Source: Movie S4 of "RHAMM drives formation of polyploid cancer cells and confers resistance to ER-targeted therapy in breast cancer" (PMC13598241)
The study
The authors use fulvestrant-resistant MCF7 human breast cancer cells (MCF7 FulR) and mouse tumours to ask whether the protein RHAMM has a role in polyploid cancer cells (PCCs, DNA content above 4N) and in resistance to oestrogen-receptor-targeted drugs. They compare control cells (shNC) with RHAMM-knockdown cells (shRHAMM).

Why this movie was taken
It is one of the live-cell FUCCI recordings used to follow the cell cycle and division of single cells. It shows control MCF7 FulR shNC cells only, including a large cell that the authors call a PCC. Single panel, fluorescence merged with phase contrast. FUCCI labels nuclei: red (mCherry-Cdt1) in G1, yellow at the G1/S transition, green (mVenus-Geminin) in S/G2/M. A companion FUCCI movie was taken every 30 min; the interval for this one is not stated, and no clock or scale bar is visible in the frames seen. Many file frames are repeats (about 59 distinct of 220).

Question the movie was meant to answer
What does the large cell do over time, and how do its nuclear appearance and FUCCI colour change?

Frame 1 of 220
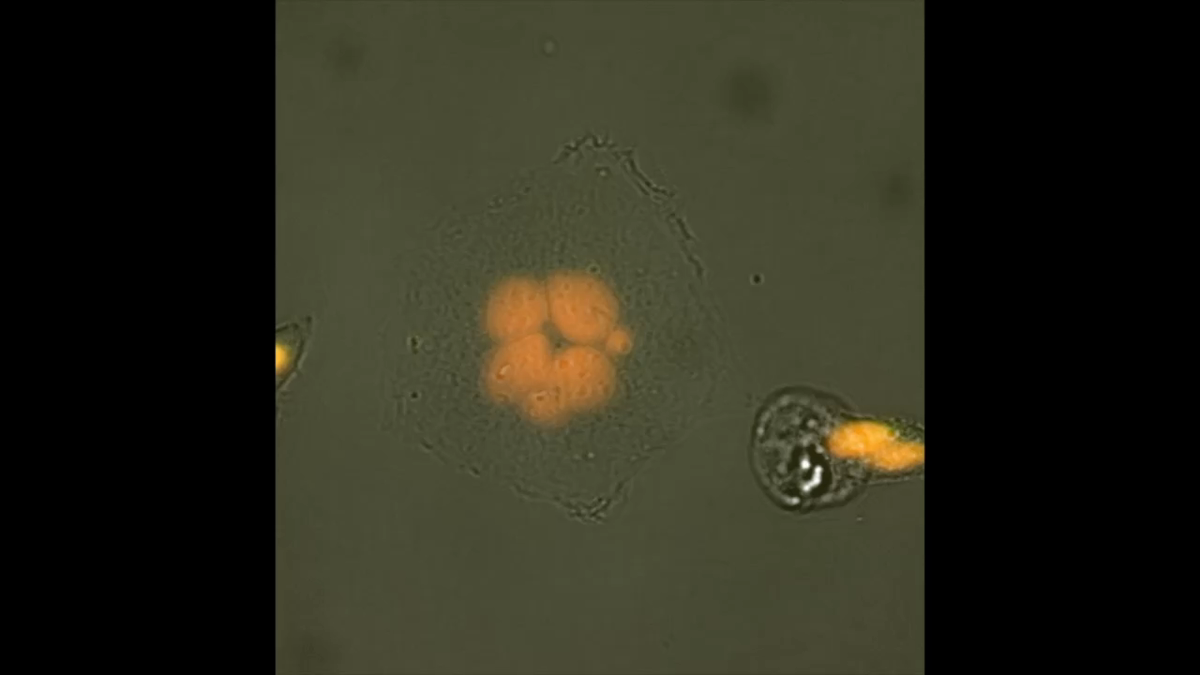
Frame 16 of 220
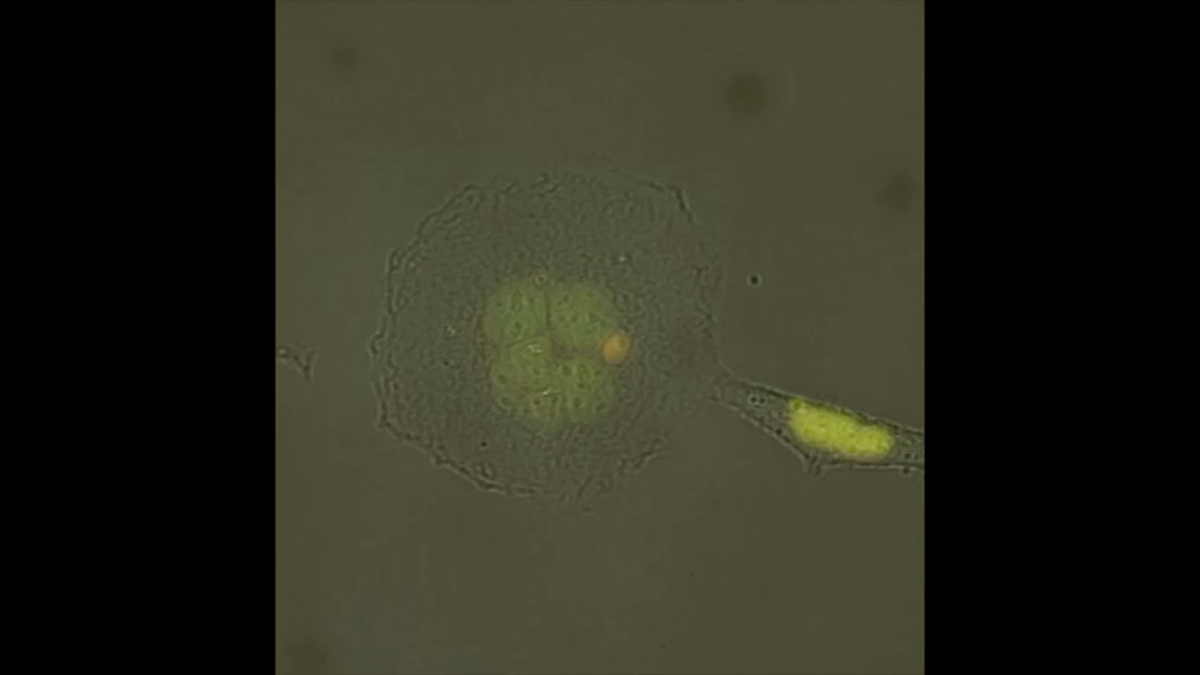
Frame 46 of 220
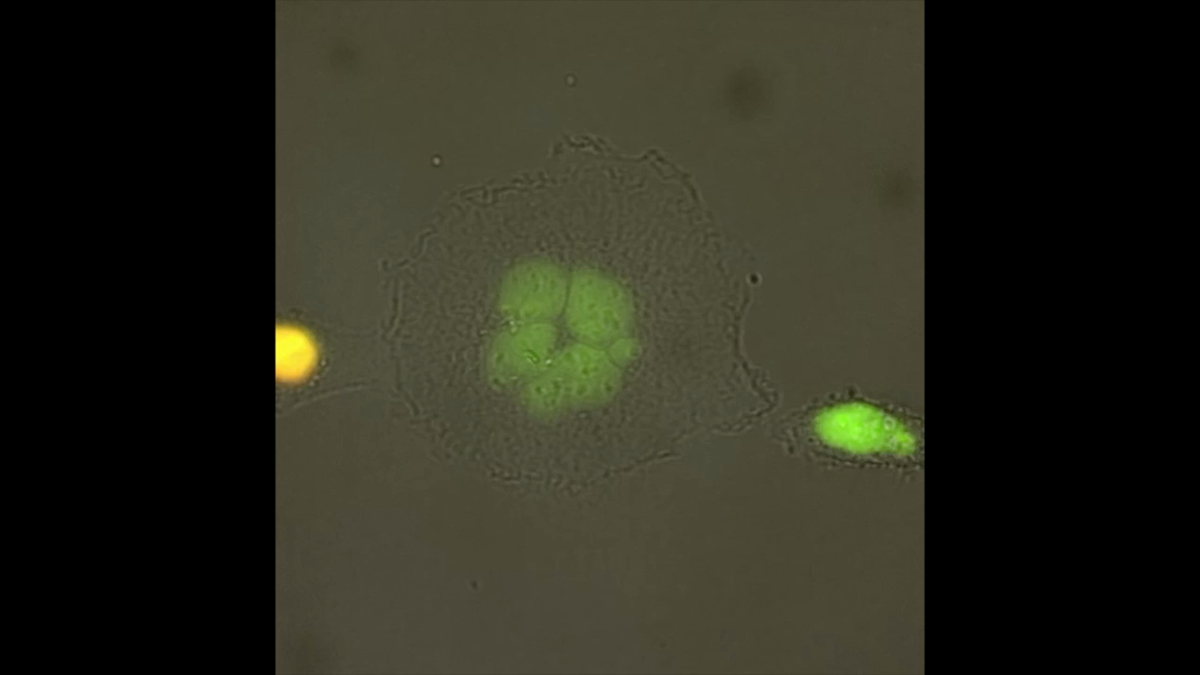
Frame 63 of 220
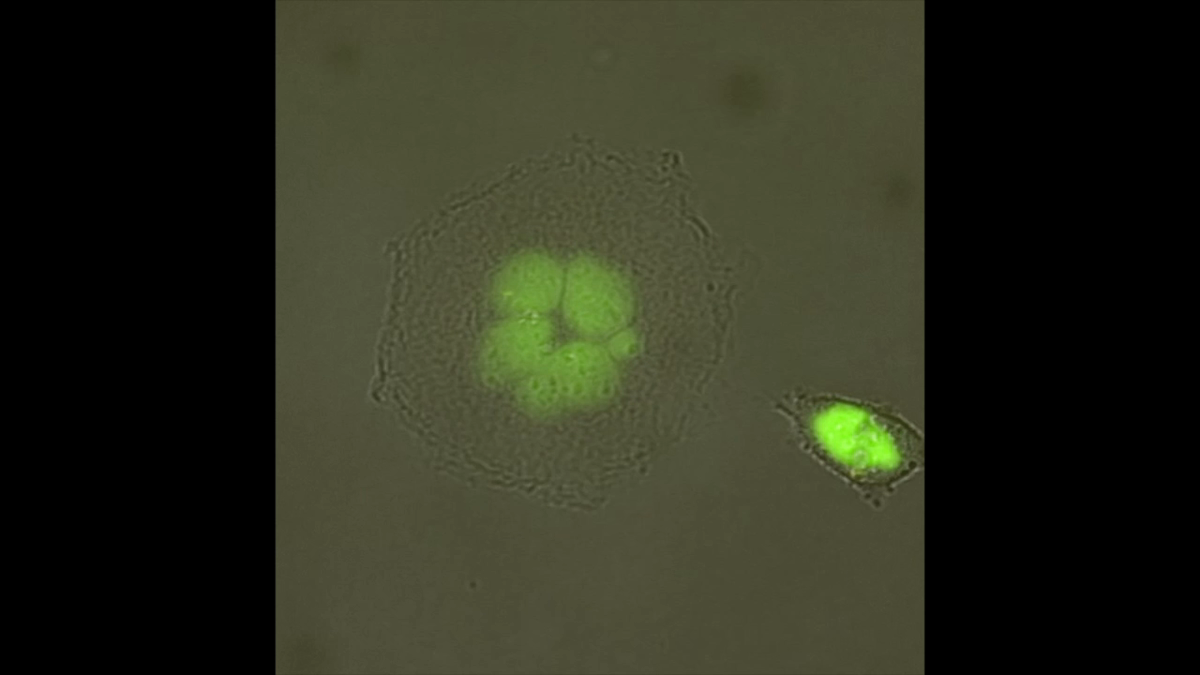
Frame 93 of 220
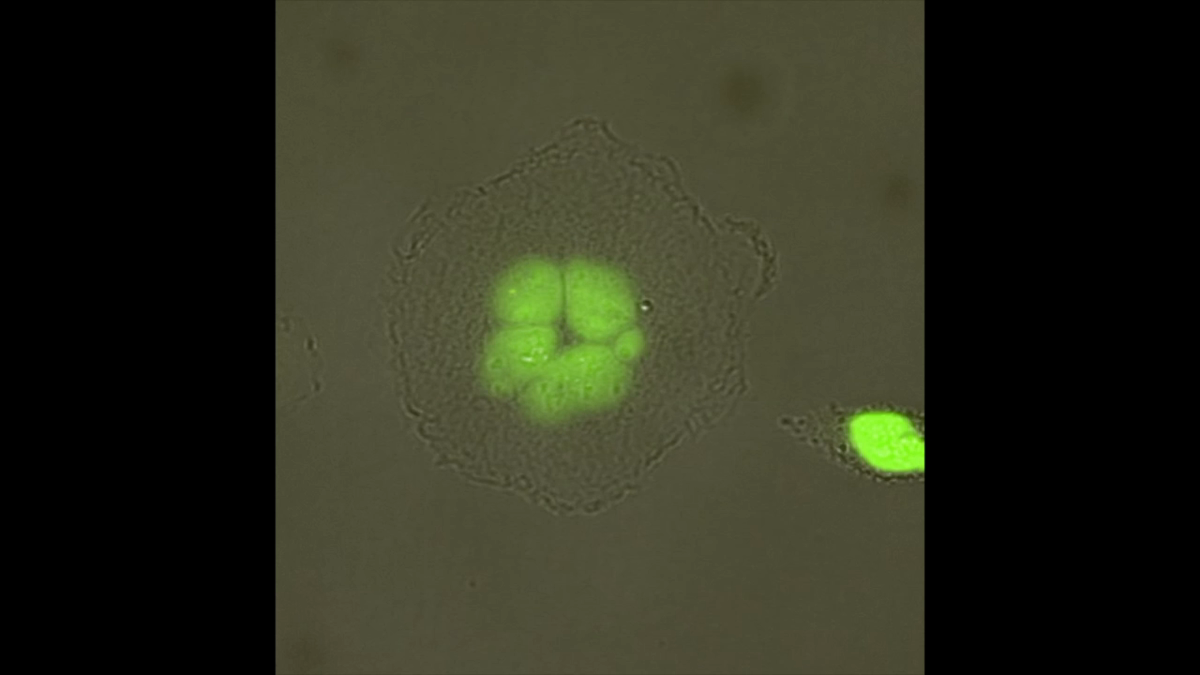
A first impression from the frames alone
The central remnant may hold as much nuclear material as the mother, or more, despite releasing three daughters. Seen, by eye from the contact sheets: total G1 nuclear area in the progeny is about twice the mother's at frame 1. The trio plus the large nucleus make up roughly two-thirds of it, more than the mother's whole cluster, and the trio alone is close to it. Inference: if area tracks DNA and the four central nuclear groups share a cytoplasm, the cell sheds smaller cells without lowering its own ploidy. The division would then maintain the polyploid cell instead of dissolving it. Nuclear flattening, and the unproven shared cytoplasm, could change this.

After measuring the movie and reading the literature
Giant cancer cell divides yet may stay giant
In one filmed giant breast cancer cell that split many ways and released three smaller cells, the nuclei left in the middle covered about 1.2 to 1.4 times the area of the mother's nuclei before it copied its DNA, but neither DNA nor the cell membrane was measured, so whether one cell kept the mother's DNA content is not proven.

First, what is missing: no DNA stain, no membrane marker and no stacks, so neither the DNA content nor the shared cytoplasm of the central nuclei can be tested. Two substitutes failed. Nuclear area does not double when the mother copies its DNA, and a ridge measure of membranes gives equally low values for pairs that are visibly separate. All below is 1 of 1 cell.

The area observation holds. A giant fulvestrant-resistant breast cancer cell has about 16,300-16,700 px of G1 nuclear area. After a multipolar division its G1 progeny total 32,000-37,000 px. The central trio and lobed nucleus cover 20,200-23,700 px, 1.2-1.4 times the mother and 61-65% of the total, whatever the cut-off. The trio alone is 0.76-0.85 of the mother.

The ploidy reading is an inference. The mother enters mitosis with twice its G1 DNA, so a centre that keeps over half reaches the mother's level. An area share of 61-65% suggests about 1.2-1.3 times. But multipolar divisions share DNA unevenly, and flattening could differ between centre and outer cells.

Whether the centre is one cell is judged by eye. About six bodies appear after division, then territories around one point with lines between several. Nuclei from separate-looking sectors gather as the trio, and the lobed nucleus moves against it and stays there. No line is visible between them from about frame 196. Partial cytokinesis explains this best; whether furrows closed and reopened, or never closed, is open. I put one central cell at or above the mother's ploidy at about 55%.

A related coming-together of two daughters is seen in Movie S1, without a ploidy comparison. S3 ends too early, S5 ends in a multinucleate mass, and S2 shows no giant-cell division in the frames sampled, so it is no matched negative. Nothing here tests RHAMM.

The source paper already reports one large daughter PCC plus smaller cells from this movie, calling it 'reductive' or asymmetric. I found no sizes in the passages read. Fig. S4 was viewed; main Fig. 3 is not among the files and could not be opened. The nearest opened paper shows polyploid progeny from cytokinesis failure during or after tripolar mitosis; giant cells that persist while releasing small ones are also described. What is left is a one-cell area budget that makes 'reductive' doubtful for the retained cell. H2B intensity in stacks with a membrane marker would decide.

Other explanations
1. Reductive: shared central cell but under 50% of the DNA. The centre would need area per DNA at least about 1.6 times that of the outer nuclei; flattening or overlap could do part of this. About 15%.
2. Trio and lobed nucleus are two cells lying against or over each other. The trio then has about 38-39% of progeny area, about 0.77 times the mother, and ploidy falls. Against: no line by eye from about 196 and nuclei stay abutted to 218. For: the ridge metric cannot exclude it, and thin overlaps are invisible in this video. About 30%.
3. Central cell never cleaved (furrows incomplete throughout). Same retention, different route; lines at 171-177 may be folds or partial furrows. About 45% as the route.
4. Display artefact. Background colour changes and the field shifts at about frame 171, but the share is within-frame and stable over three cut-offs. Under 5%.

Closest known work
PMC13598241 (source, passages read): same cell; one large PCC plus smaller progeny; no quantity.
PMC13325660 (CIN-seq, opened), nearest: about 75% of non-chaotic tripolar-mitosis progeny are polyploid, attributed to cytokinesis failure during or after division, with live imaging and FISH. Same mechanism; differs in MCF10A, non-giant mothers, no mother-to-retained-cell comparison. What is left as new is only the one-cell area budget.
PMC9957731 (opened): giant cells persist while releasing small cells; ploidy estimated from nuclear size; ovarian cancer, different route.
PMC2289843 (opened): DNA per pole in multipolar divisions varies (18-46% tripolar, 16-34% tetrapolar).
PMC6721694 (opened): heat-stressed MCF-7 polyploidy by slippage, cytokinesis failure and fusion, then multipolar division.
PMC9560164 (opened): cell fusion and multipolar division by tracking.
PMC4089188 (not opened, abstract only): asymmetric division of giant cancer cells by budding.

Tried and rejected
Area as a DNA gauge through the mother's cycle: failed, no doubling. Ridge barrier as a membrane test: failed, because visibly bounded pairs fell to the same values. Area^1.5 volume proxy: central share 64-67%, central/mother 1.5-2.0, but total/mother 2.4-2.9 overshoots the expected 2, so it is not used. Integrated Cdt1 not used as DNA, since the reporter rises through G1. Trio alone equal to mother: rejected (0.76-0.85). S1 mother-to-progeny areas not used: mother seen only in G2 (6,008 px), identities after frame 80 uncertain. First S1 script crashed, rerun in a check.

